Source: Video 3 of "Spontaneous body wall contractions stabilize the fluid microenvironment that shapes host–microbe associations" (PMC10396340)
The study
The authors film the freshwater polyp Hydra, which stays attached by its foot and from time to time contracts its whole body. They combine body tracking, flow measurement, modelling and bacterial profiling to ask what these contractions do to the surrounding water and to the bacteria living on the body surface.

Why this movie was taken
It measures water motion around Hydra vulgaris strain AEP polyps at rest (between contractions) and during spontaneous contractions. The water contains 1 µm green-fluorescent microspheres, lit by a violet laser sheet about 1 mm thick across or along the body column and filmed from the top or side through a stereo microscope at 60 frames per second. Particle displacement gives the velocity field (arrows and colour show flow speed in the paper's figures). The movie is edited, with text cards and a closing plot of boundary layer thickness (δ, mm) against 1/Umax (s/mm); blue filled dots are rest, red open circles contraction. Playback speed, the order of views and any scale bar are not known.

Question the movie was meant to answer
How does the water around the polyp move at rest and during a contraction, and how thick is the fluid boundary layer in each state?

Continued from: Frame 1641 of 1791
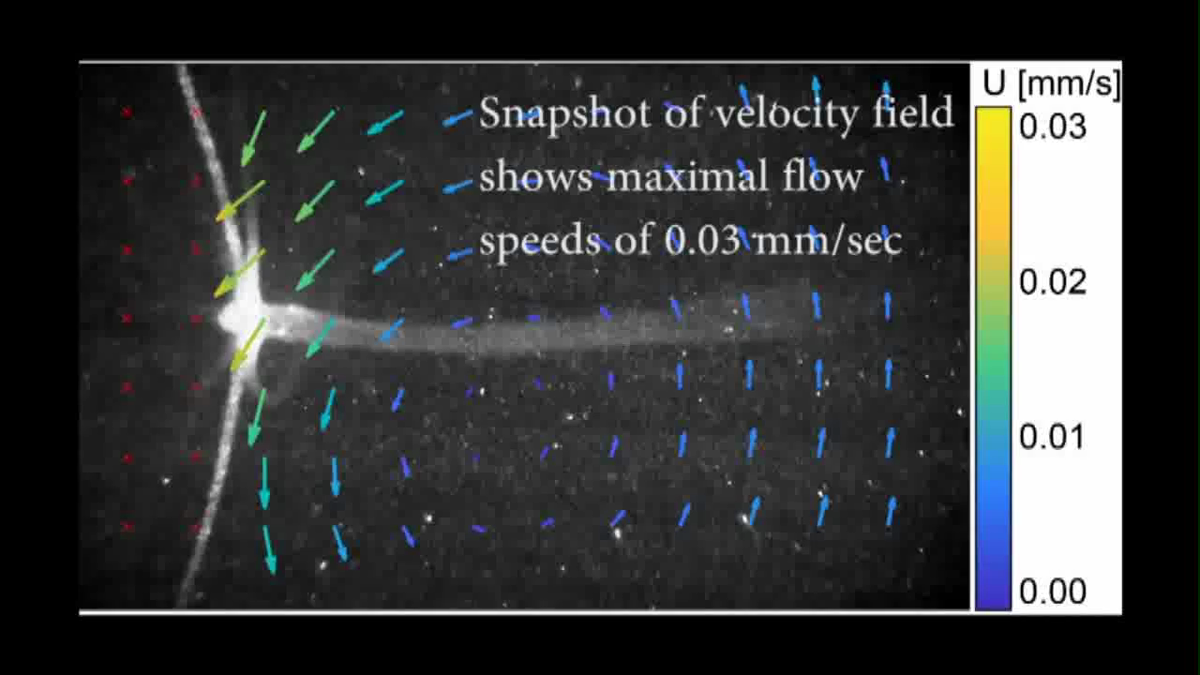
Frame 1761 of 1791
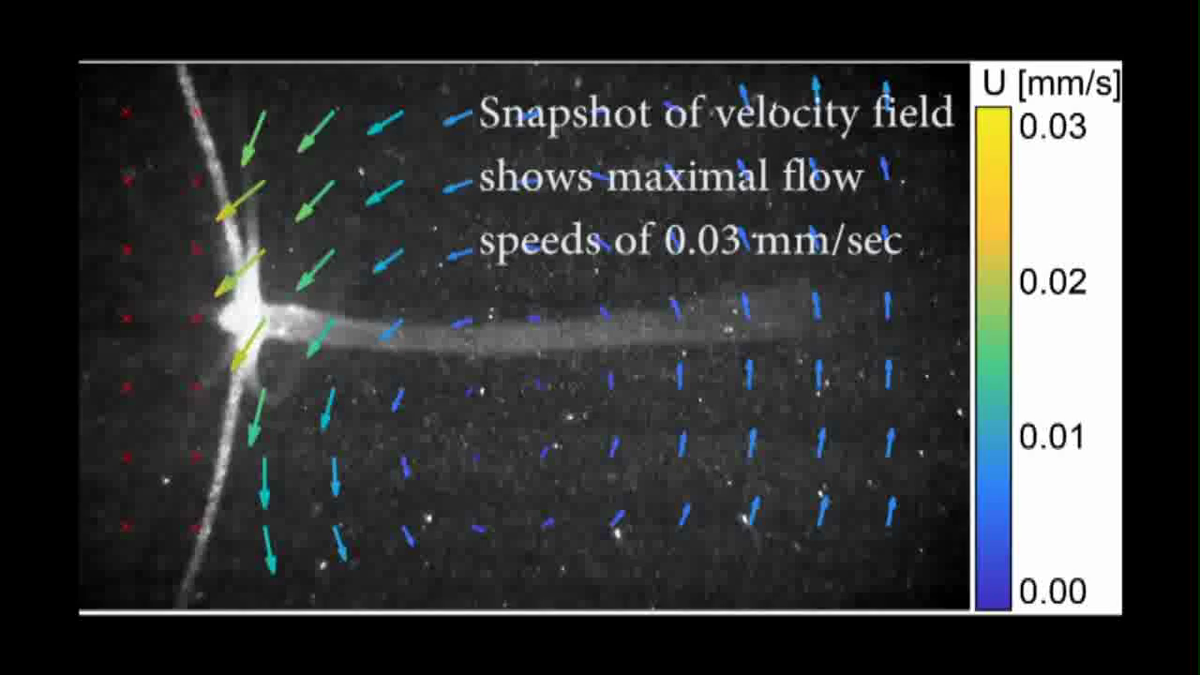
The resting polyp and its water do not advance here: one instant of the sway is held, so nothing can be learned about how steady the flow is.

The held map does qualify my view that the swaying crown drives the loop. Near the head, vectors weaken away from the crown, as expected if the animal drags water with it. Toward the foot, however, the reversed flow stays about equally fast over the dim column, on both flanks and beyond its lit end. Water stirred by that thin column alone should slow with distance, and a column held by its foot should slow the water beside it. The column was not drifting along with this flow either, because during the sway it turned with the head while microspheres there went the other way. The foot-ward flow is therefore probably wider circulation or return flow passing a column that lies partly outside the sheet.

The lack of a speed dip at the column does not mean there is no boundary layer, because the grid is about as coarse as the column is wide. Resting δ is still not shown.

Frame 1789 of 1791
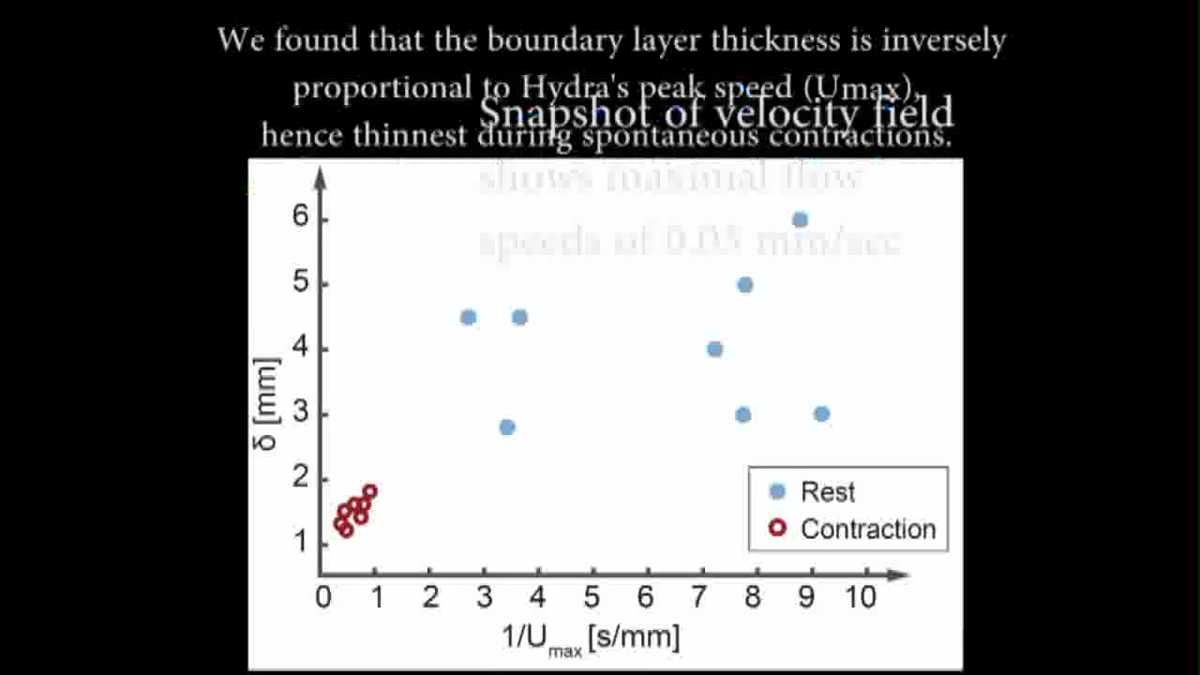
Hydra's contraction thins the layer of water tied to its body: δ is about 1.2–1.8 mm in contraction against roughly 3–6 mm at rest, with no overlap. Peak speeds are about 1–3 mm/s and 0.1–0.4 mm/s. A brief, muscle-driven pull probably gives viscosity little time to spread motion outward, whereas slow movement at rest lets it spread further.

The caption calls δ inversely proportional to peak speed, but speed differs about tenfold and δ only about threefold. That is nearer the inverse square-root scaling expected of laminar layers. Among the resting points alone there is no clear trend, since the three fastest average about 3.9 mm and the five slowest about 4.2 mm, so the relation rests mainly on the difference between states.

The 0.03 mm/s resting snapshot would lie far beyond the plotted axis, so it probably caught a slow moment and exaggerates the contrast in speed.

The thinner layer and faster flow should steepen shear and bring fresher water closer to the glycocalyx. Whether its bacteria respond is not tested here.

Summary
A Hydra polyp sits in a film of water that its body surface drags along, and its muscle sets how fast that water moves. During contraction (frames 353–573), two polyps pulled their heads down through the lit layer toward the foot, probably by nerve-net-triggered shortening of the outer epithelium's lengthwise fibres, while long tentacles trailed behind. The right polyp did this in two pulls with a near-halt between them. Both then stayed contracted as the tentacles settled (573–605).

The velocity-field sequence (605–693) replays the right polyp's contraction, so it is not a further example. The crown sank, paused and pulled again. Nearby water turned with the tentacles while distant water barely moved. The contraction map reached 3 mm/s (693–953) and best fits the crown's first entry into the sheet; its profile faded over about 1.5 mm (997).

At rest (1297–1637), an extended polyp swung about its foot-ward end without contracting, and water turned in a slow loop, at no more than 0.03 mm/s in the snapshot (1641–1761). The closing plot (1789) put the boundary layer at 1.2–1.8 mm in contraction and about 3–6 mm at rest. Playback speed is not stated. If the hub's fastest travel matches the map's 2–3 mm/s, the replayed contraction took only about 2–4 seconds.

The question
The movie answers this partly. Water flow is clearly different in the two states: slow circulation at rest (1441–1761), and fast, local turning around the crown during contraction (621–697). The plot clearly separates the layers, about 1.2–1.8 mm against 3–6 mm, at peak speeds of about 1–3 and 0.1–0.4 mm/s (1789).

The steps behind those numbers are less clear. Only one contraction profile is shown (997), and it probably starts among the tentacles rather than at the body column. No resting profile appears, and some vectors probably track tissue. The 0.03 mm/s snapshot lies outside the plotted resting range. Strict inverse proportionality is not convincing, because speed differs about tenfold but thickness only about threefold, and the resting points alone show no clear trend.

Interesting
1. *A contraction can come in separate pulls.* The right polyp's crown halted, then sank abruptly again, in the raw view (about 505–532) and in its replay (661–693). This could mean successive nerve-net pulses, as known from contraction bursts (PMC7452734), each renewing the flow before viscosity stops it. Fairly sure of the two pulls, because microspheres move continuously across the second in the raw view; but it is one contraction of one animal, and the nerve pulses are inferred. Calcium imaging of the outer epithelium alongside uncut particle tracking would test it.

2. *The resting polyp swings, and the water near its crown moves with it.* Extended tentacles might stir water between contractions (1441–1641). The swing is clear and fits the slow revolving about the foothold shown in the study's opening movie. Its share in the flow is uncertain, because water near the foot went the opposite way to the column. Compare anaesthetised or muscle-inhibited polyps and a polyp-free dish under the same lighting.

3. *The contraction flow is uneven around the animal.* One side fades to slow water, while the other leads into a fast turning band (693–953), probably over the hub and leading tentacles. Bacteria at different sites could then meet different shear. Fairly sure of the pattern, unsure of its effect. Three-dimensional flow tracking in intact and tentacle-free polyps, with regional bacterial counts, would test both.

